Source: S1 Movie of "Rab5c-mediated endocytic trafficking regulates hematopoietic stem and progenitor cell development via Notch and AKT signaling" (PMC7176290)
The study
The authors change the activity of Rab5c, a small GTPase of the endocytic trafficking machinery, in zebrafish embryos and test what this does to the production of hematopoietic stem and progenitor cells, which arise in the wall of the dorsal aorta. One method is knockdown with an antisense morpholino injected at the one-cell stage.

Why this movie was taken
It is the control half of a pair of movies used to check blood flow in morpholino-injected embryos. This embryo received the control morpholino; the companion movie shows an embryo injected with rab5c morpholino. It is a time-lapse of a living embryo in a single panel labelled "Control". The image looks like transmitted light, and no fluorescent marker is mentioned for it. The file has 55 frames; the embryo's age, the exact body region and the frame interval are not stated, and no clock is printed. Scale bar 100 µm.

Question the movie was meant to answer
What does blood flow look like in a control-injected embryo, as a reference for comparison with rab5c knockdown?

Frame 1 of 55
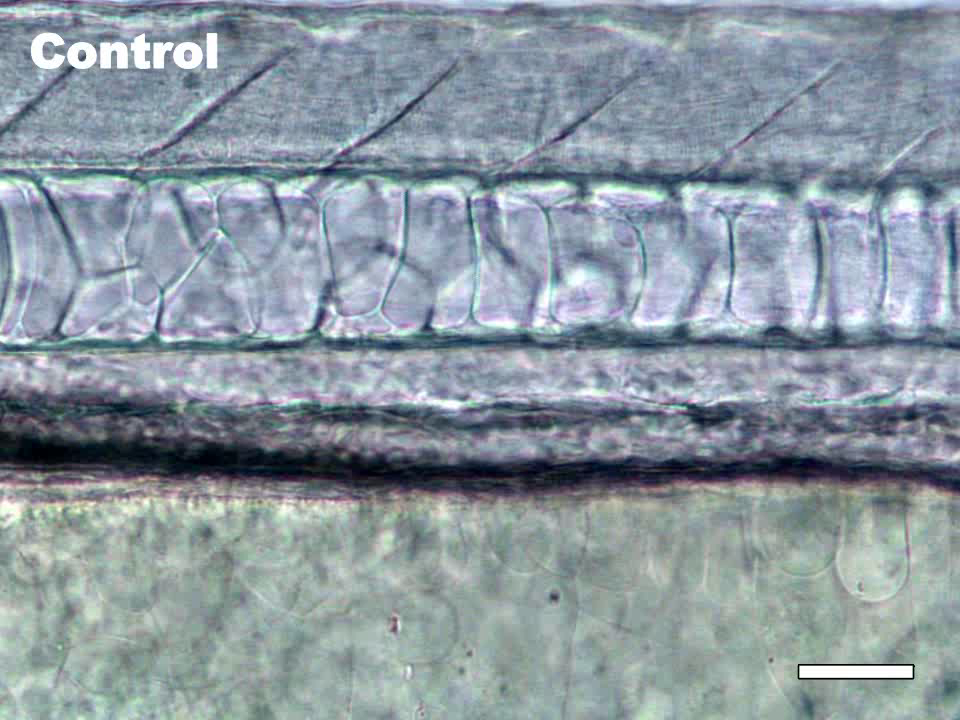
This is the trunk of a live zebrafish embryo in side view, unstained. Slanting myosepta divide the striped axial muscle. Beneath it lies the notochord, a rod whose large vacuolated cells press against their sheath and stiffen the body. Two channels run between notochord and yolk; from their position, the upper is most likely the dorsal aorta and the lower the posterior cardinal vein, with a thin, partly in-focus wall between them. In zebrafish generally, the heart pumps primitive erythrocytes tailward through the aorta, and the vein returns them toward the heart.

That circulation matters here because blood stem cells arise from hemogenic endothelium in the aortic floor, and other work shows that flow supports this step through shear stress and nitric oxide. If rab5c loss stopped the circulation, fewer stem cells could be a secondary effect. This control morpholino embryo sets the normal reference.

At this moment both channels look open rather than collapsed, and their mottled, grainy contents probably are packed blood cells, though out-of-focus tissue could add to the texture. Turgid notochord cells and regular segments suggest healthy trunk tissue. One frame cannot show movement; flow would appear as that grain shifting between frames, in opposite directions in the two vessels, while the walls and notochord stay put.

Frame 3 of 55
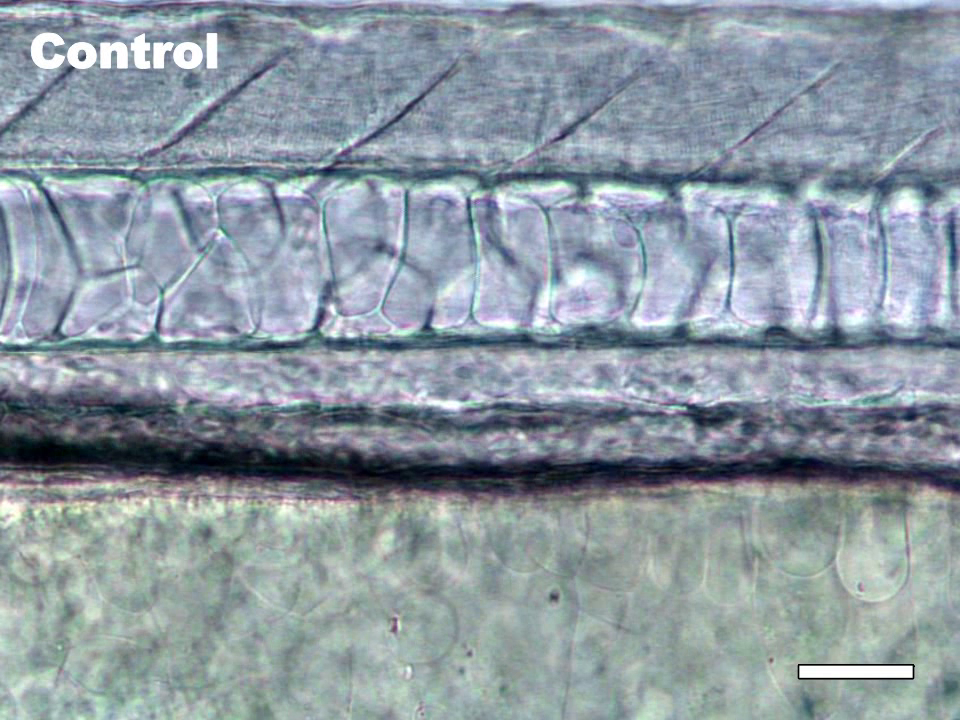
Blood is flowing through both vessels, and in opposite directions. The cell pattern in the upper channel shifts toward the tail, probably by about 100 µm in the first step and 60 µm in the second. In the lower channel it shifts toward the head by about 30–40 µm per step. Head and tail are judged from the myosepta, whose upper arms slant tailward in fish. Outflow above and return below is what dorsal aorta and posterior cardinal vein should show, so the identification from position is now much stronger.

The notochord cell borders, myosepta and endothelial wall hold their positions, so blood is moving, not the embryo. This supports reading the texture as circulating cells, most likely primitive erythrocytes. A faint echo of each frame persists in the next, so some texture seems to stand still when the blood does not.

The arterial blood moves faster than the venous blood here and may be slowing, as it would after a heartbeat.

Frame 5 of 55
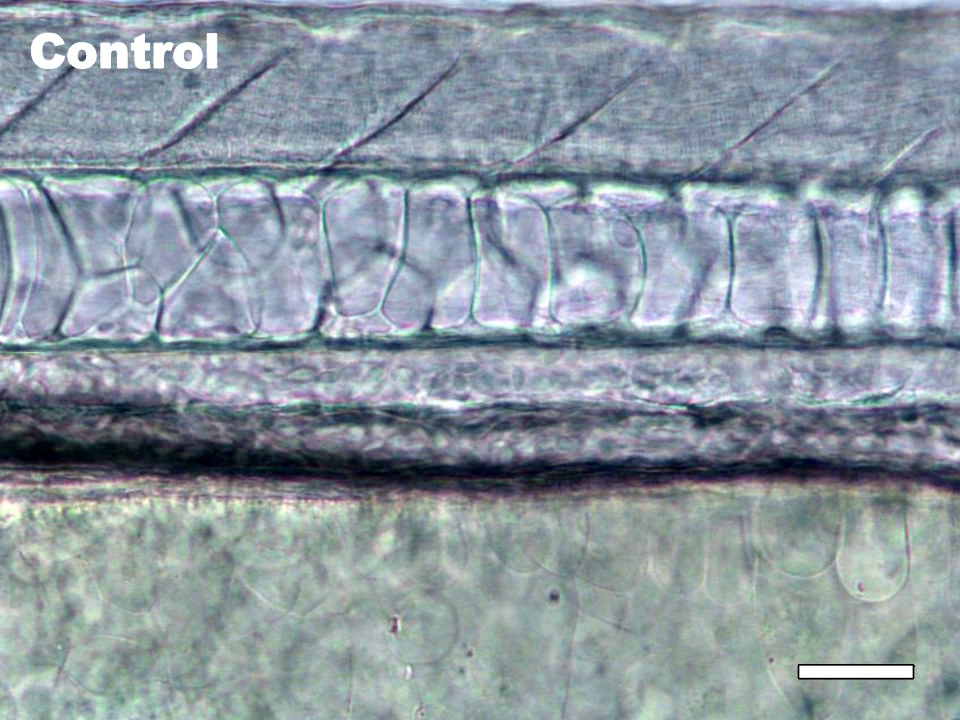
The aortic blood is slowing as the push of a heartbeat fades, so its individual cells can now be made out. Its cells travel about 40 µm tailward in the first step and 25 µm in the second, less than half the pace at the start. As they slow, oval outlines crowd the middle stretch of the lumen where the third frame showed only fine grain, which supports reading them as circulating cells, most likely primitive erythrocytes. Less blur at lower speed probably helps, though cells moving into focus could add to it.

In the vein, blood keeps returning toward the head by roughly 30 µm per step in the clearer of the two steps, so its contents are not stagnant and arterial blood is no longer much faster than venous blood.

The thin, elongated profiles along the aortic floor stay fixed while the blood beside them changes. They are probably flattened endothelial cells exposed to the flow; nothing here shows whether any are hemogenic.

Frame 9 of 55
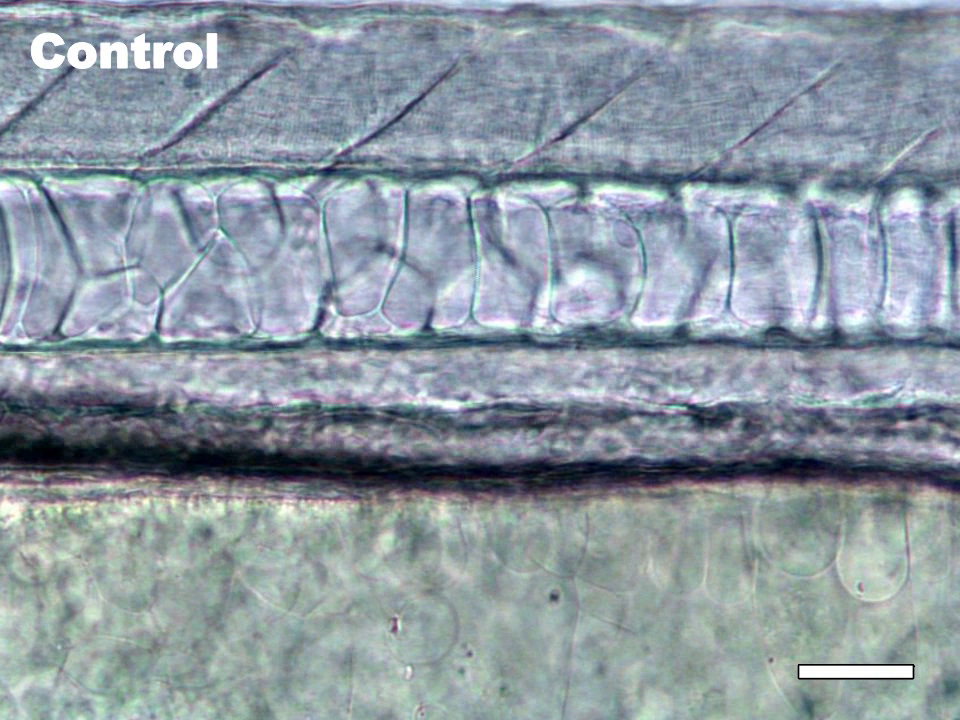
A heartbeat drives the aortic blood tailward. The oval cells that crowded the lumen move only about 16 µm in the first step, roughly one cell length, and so stay recognizable. They then move about 30 µm, and after that travel too far, probably 90 µm or more per step, to be matched with confidence. By now the contents are a smooth, faintly streaked haze. The change from slow drift to surge takes two or three frames, as expected when the ventricle ejects.

The flattened endothelial profiles on the aortic floor and the notochord cell borders stay sharp, so a general loss of focus is unlikely, though motion blur, cells shifting in depth and video compression could all soften the blood.

The vein responds very differently. Its blood moves headward at a nearly constant 20–30 µm per step while the artery accelerates, which fits damping of the pulse before blood reaches the veins, as is general in zebrafish.

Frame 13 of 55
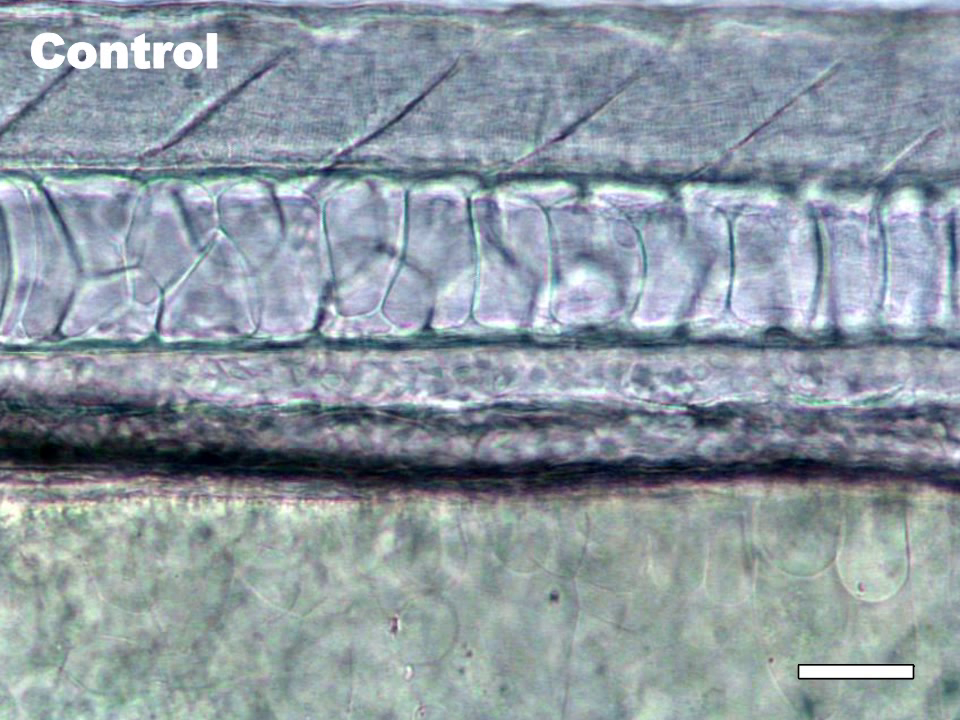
The aortic blood slows steadily as the push from the last heartbeat fades. Its tailward steps shrink from probably more than 100 µm to about 60, 36 and 20 µm. The lumen is hazy at first; then rounded cells sharpen, and dark outlines about 15 µm across, a plausible size for primitive erythrocytes, now stand out along its length. Some can be followed into this frame, each moving roughly one to two cell lengths tailward. Fast, slow, fast and slow again, beside unchanged notochord borders, is pulsatile flow, although without a frame interval it gives no heart rate.

Some of these cells pass just above the endothelial floor, where blood stem cells would emerge. Their travel with the stream marks them as circulating blood cells rather than cells budding from the wall.

Venous blood returns headward at about 30–40 µm per step, somewhat quicker than before. The arterial pulse may therefore reach the vein late and much reduced.

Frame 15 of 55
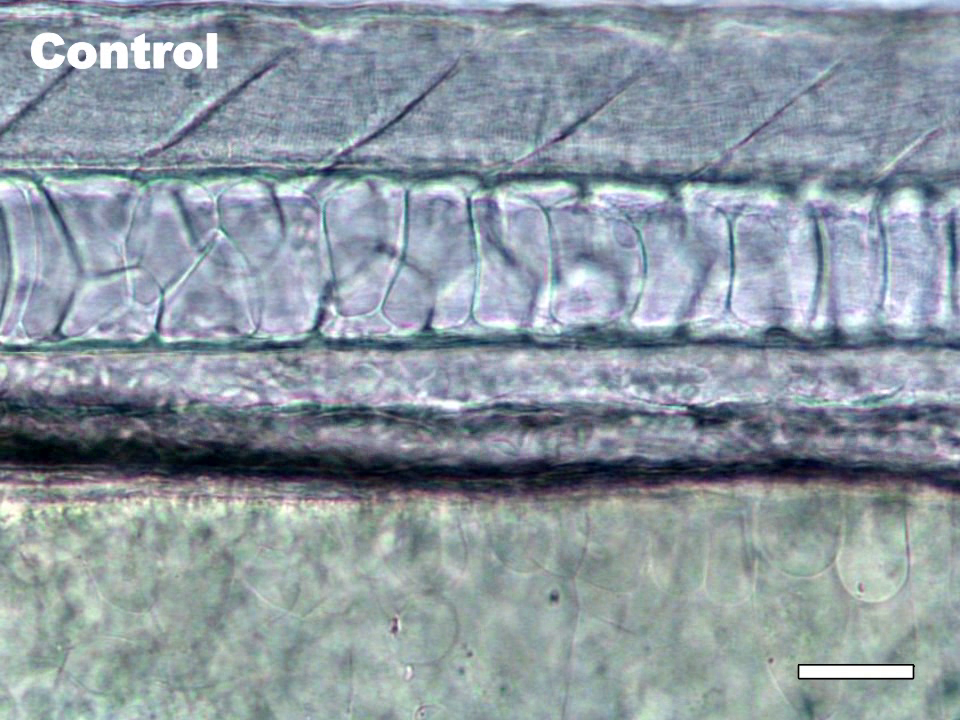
The aortic blood is in the quiet part of the heartbeat. Its cells drift only about 16 µm tailward in the first step and cannot be matched with confidence across the second, although the weak trace there fits a similar pace. Crisp ovals still fill parts of the lumen, while others have been replaced, as expected when slow blood carries new cells into view. No surge has begun, and a slow phase between pushes is not a stall.

A cluster of dark, rounded profiles just above the aortic floor stays in nearly the same place, although its internal arrangement changes. A faint dark pattern has been in this place since the first frame, so something stationary, such as tissue behind the blood or cells attached to the wall, probably lies under the passing cells. Nothing here identifies emerging stem cells.

Venous blood moves headward by about 30–45 µm in the first step. In the second its coarse grain is replaced by a finer, streakier pattern that cannot be matched, so its pace there is unknown.

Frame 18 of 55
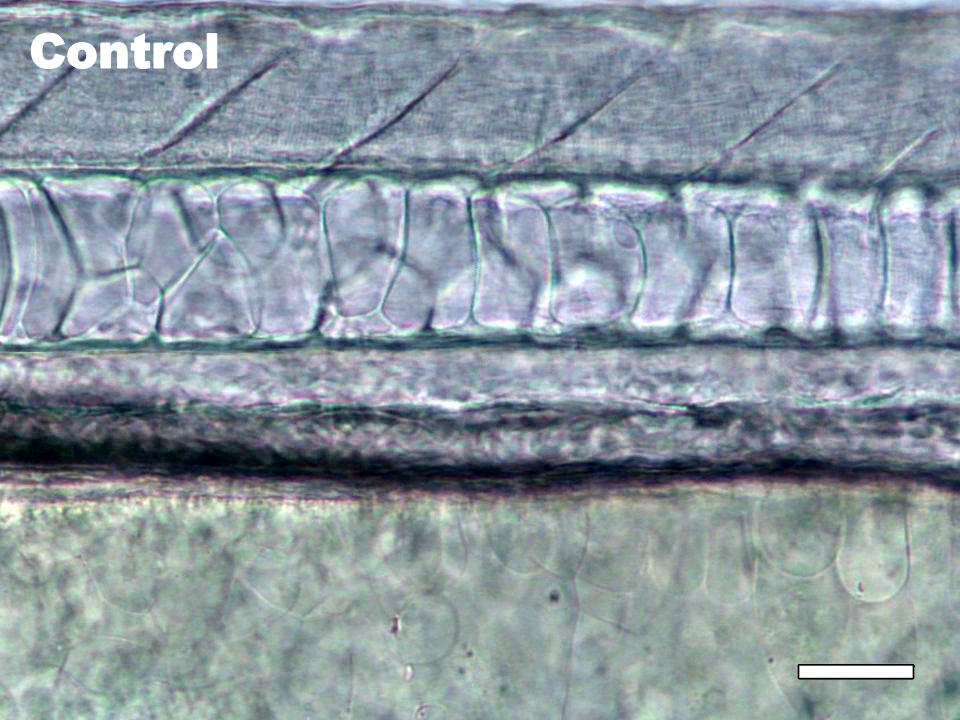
A second heartbeat surge reaches the aortic blood. Its cells drift only about 20 µm tailward in each of the first two steps, so the slow phase was long, and then jump about 60 µm in the last. The remaining crisp ovals give way to a smoother haze, while the notochord borders and the flattened endothelial profiles on the aortic floor stay sharp. This surge begins about ten frames after the first, the earliest hint of a beat length.

The dark cluster above the aortic floor loses its crisp outlines but a faint smudge remains. Passing blood cells probably gave it the crisp rounded look, while a stationary structure beneath them accounts for what persists.

Venous blood keeps moving headward at about 25 µm per step and does not jump with the aorta. Its grain turns from fine streaks to coarse, rounded profiles without a clear change of pace, so texture alone is a poor guide to venous speed.

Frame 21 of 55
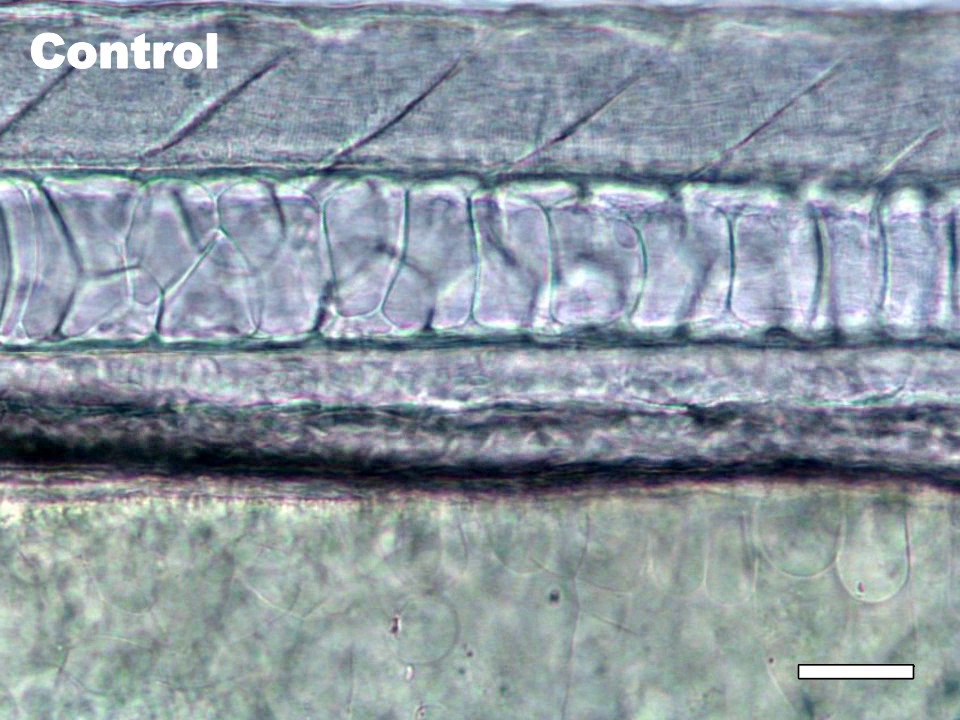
The latest heartbeat's push has passed its peak, and the aortic blood is slowing. Its tailward step probably approached 100 µm just after the surge began and then fell to about 50 µm; the last step cannot be matched. The lumen stays hazy at first; then cell outlines return above the aortic floor, and by now closely packed, rounded to narrow profiles line much of the vessel beside equally sharp notochord borders. The cells are distinct before flow has reached its slowest pace, so clear outlines do not by themselves mean slow blood.

The dark cluster above the aortic floor reappears in the same place. Stationary tissue behind the blood or cells attached to the wall best explain this return, with passing cells adding to it. Nothing shows a cell emerging.

Venous blood goes on returning headward, at about 25 µm and then 35 µm per step. That brief rise follows the arterial surge by a frame or two, as a delayed and damped pulse would.

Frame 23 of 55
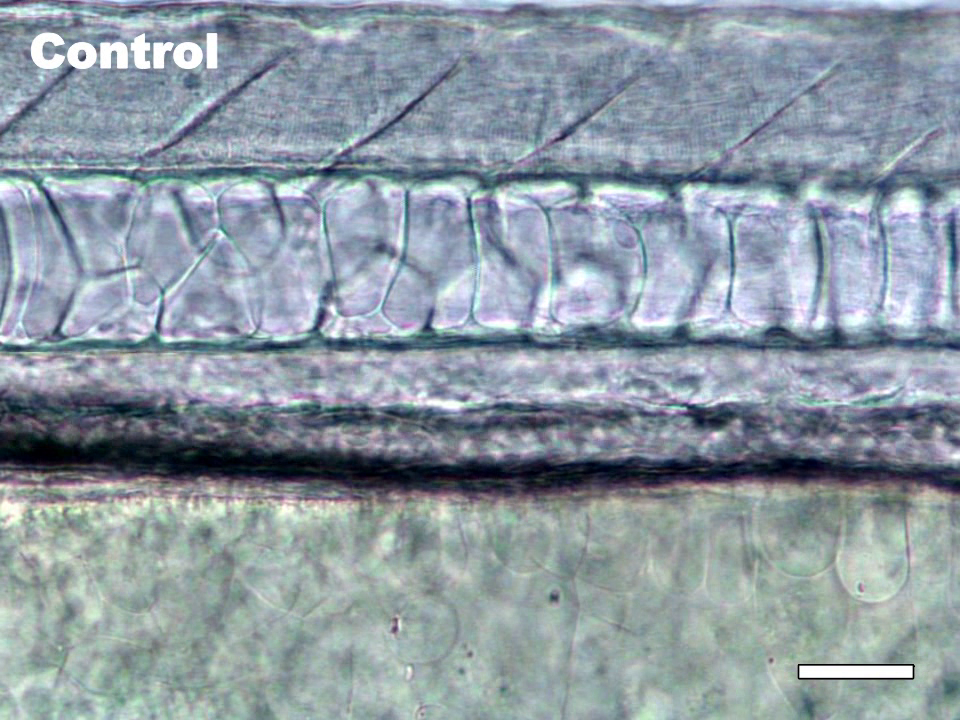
Tailward aortic flow continues at a moderate pace, and nothing shows a new heartbeat arriving. The cells probably move about 50 µm in the first step and cannot be matched in the second. Closely packed outlines along much of the lumen give way to fine mottling, while the notochord borders and endothelial floor stay sharp. Because cells move several of their own lengths per step, this may simply be a new set of cells in view.

The dark, rounded profiles just above the aortic floor look crisper in the same place, but the whole picture, muscle and notochord included, is slightly crisper here, so this is no evidence of a change in those cells. Their staying put still favours a stationary component, of unknown identity. None is seen emerging.

Venous blood keeps moving headward at about 25 µm per step while the arterial stream runs faster, again showing how much less the vein feels the beat.

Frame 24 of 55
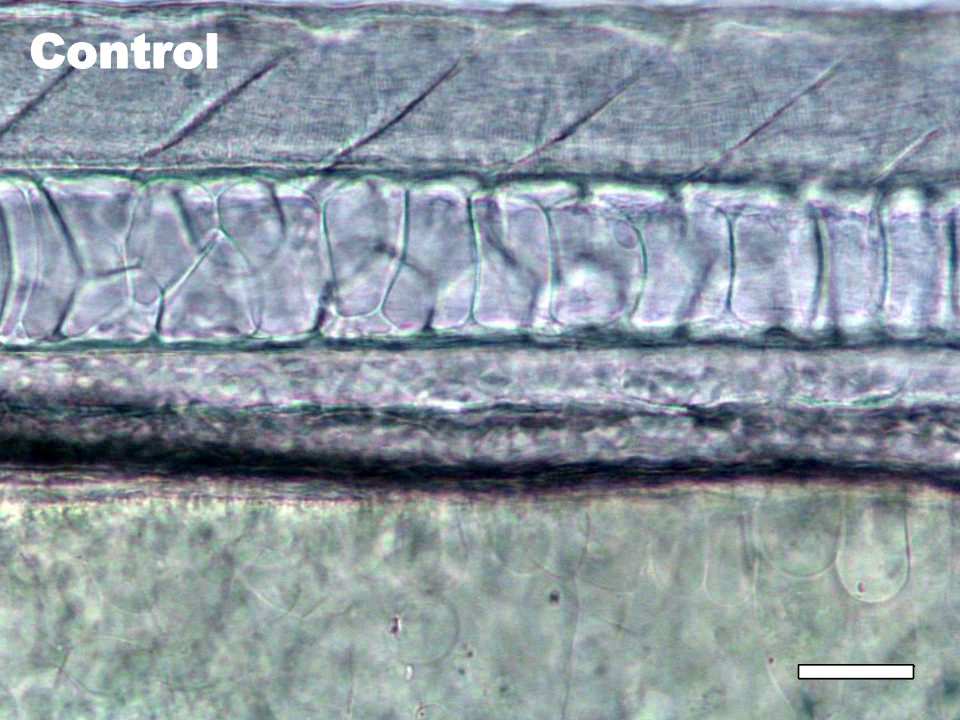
The aortic cells come back into clear view without a surge. Small oval outlines reappear along the middle of the lumen and toward one end, where the last frame showed only fine mottling, while the notochord borders and endothelial floor are unchanged. The cell pattern cannot be matched across this single step, so its speed is unknown. Clearer cells are consistent with blood late in the beat, but could equally be new cells passing through focus.

The dark profiles above the aortic floor stay in place, although they become paler and break into a different arrangement. Blood cells moving in front of a stationary structure would look like this; a cell budding from the wall would not change within one frame.

In the vein, coarse rounded grain softens into lengthwise streaks. The shift is too uncertain to say whether venous blood quickened, so this step does not support opposite phases in the two vessels.

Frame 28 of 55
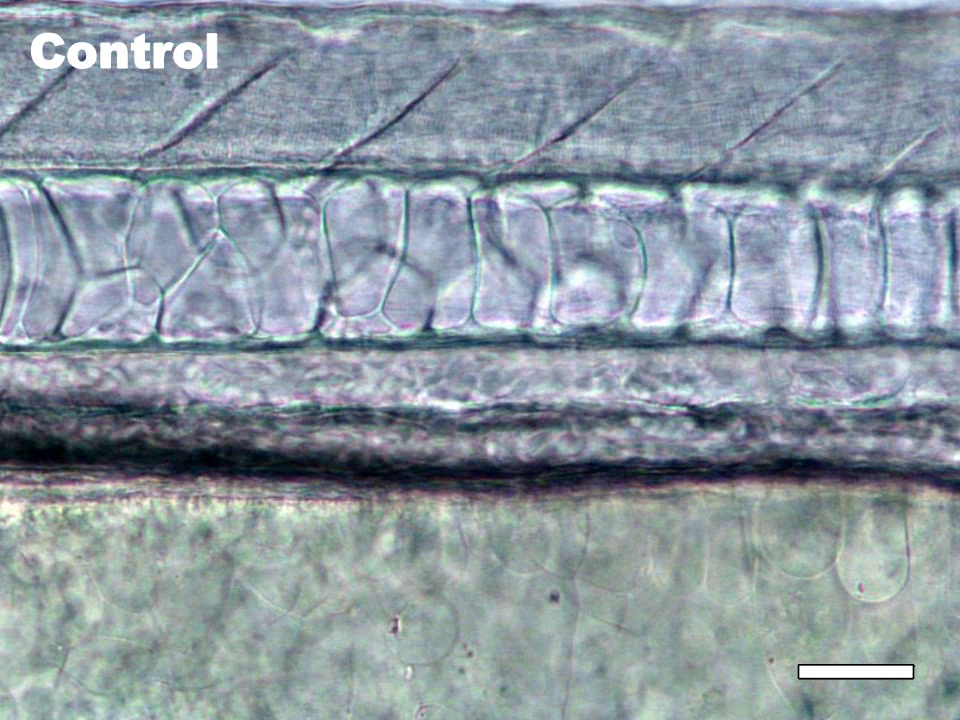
A third heartbeat surge is carrying the aortic blood tailward and has not yet faded. The cells travel about 34 and then 27 µm per step, the slow end of the beat, and then jump to nearly 70 µm in each of the last two steps. Crisp ovals persist until the surge begins and then smear into a haze; thin, overlapping oval and slanted outlines now show through it, while the notochord borders and endothelial floor stay sharp. This surge starts about nine frames after the last one, so the beat is looking regular. The slanted outlines may be flattened erythrocytes seen partly edge-on, or cells drawn out by motion.

The dark cluster above the aortic floor keeps its place through the surge, which blood carried in the main stream could not do, so at least part of it is stationary.

Venous blood moves headward at about 30–45 µm per step throughout. It may crest near this surge, but its change is small beside the more than twofold arterial rise.

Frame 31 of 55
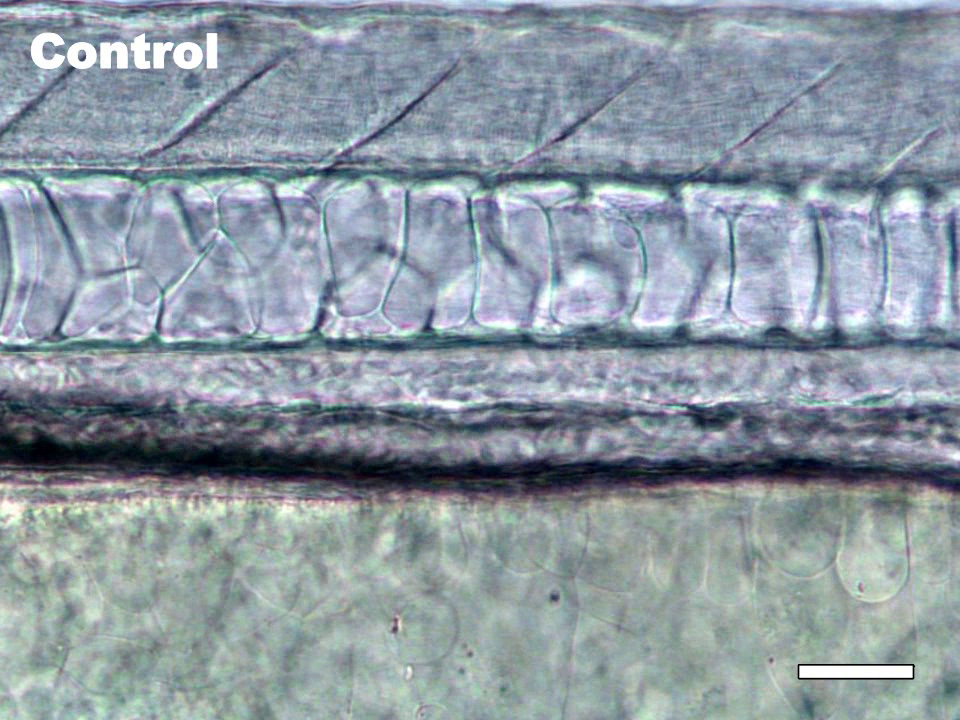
The aortic blood is slowing after the surge, not picking up. Its tailward steps shrink from about 40 to 30 to 25 µm, the same gradual decline that followed the first surge. The thin, overlapping cell outlines are replaced at each step, but the blood does not return to haze, and the notochord borders and endothelial floor stay sharp.

Faint, curved outlines resting above one flattened endothelial profile disappear, leaving the thin profile in place. They were probably passing blood cells, rather than part of the wall or cells budding from it. The dark near-wall cluster first darkens, then becomes paler and finer, as expected of blood cells passing in front of a structure that stays put.

Venous blood moves headward at about 35 µm per step in the first two steps, then cannot be matched. At this point in the beat arterial and venous blood travel at nearly the same pace, because the artery has lost its push while the vein hardly changes.

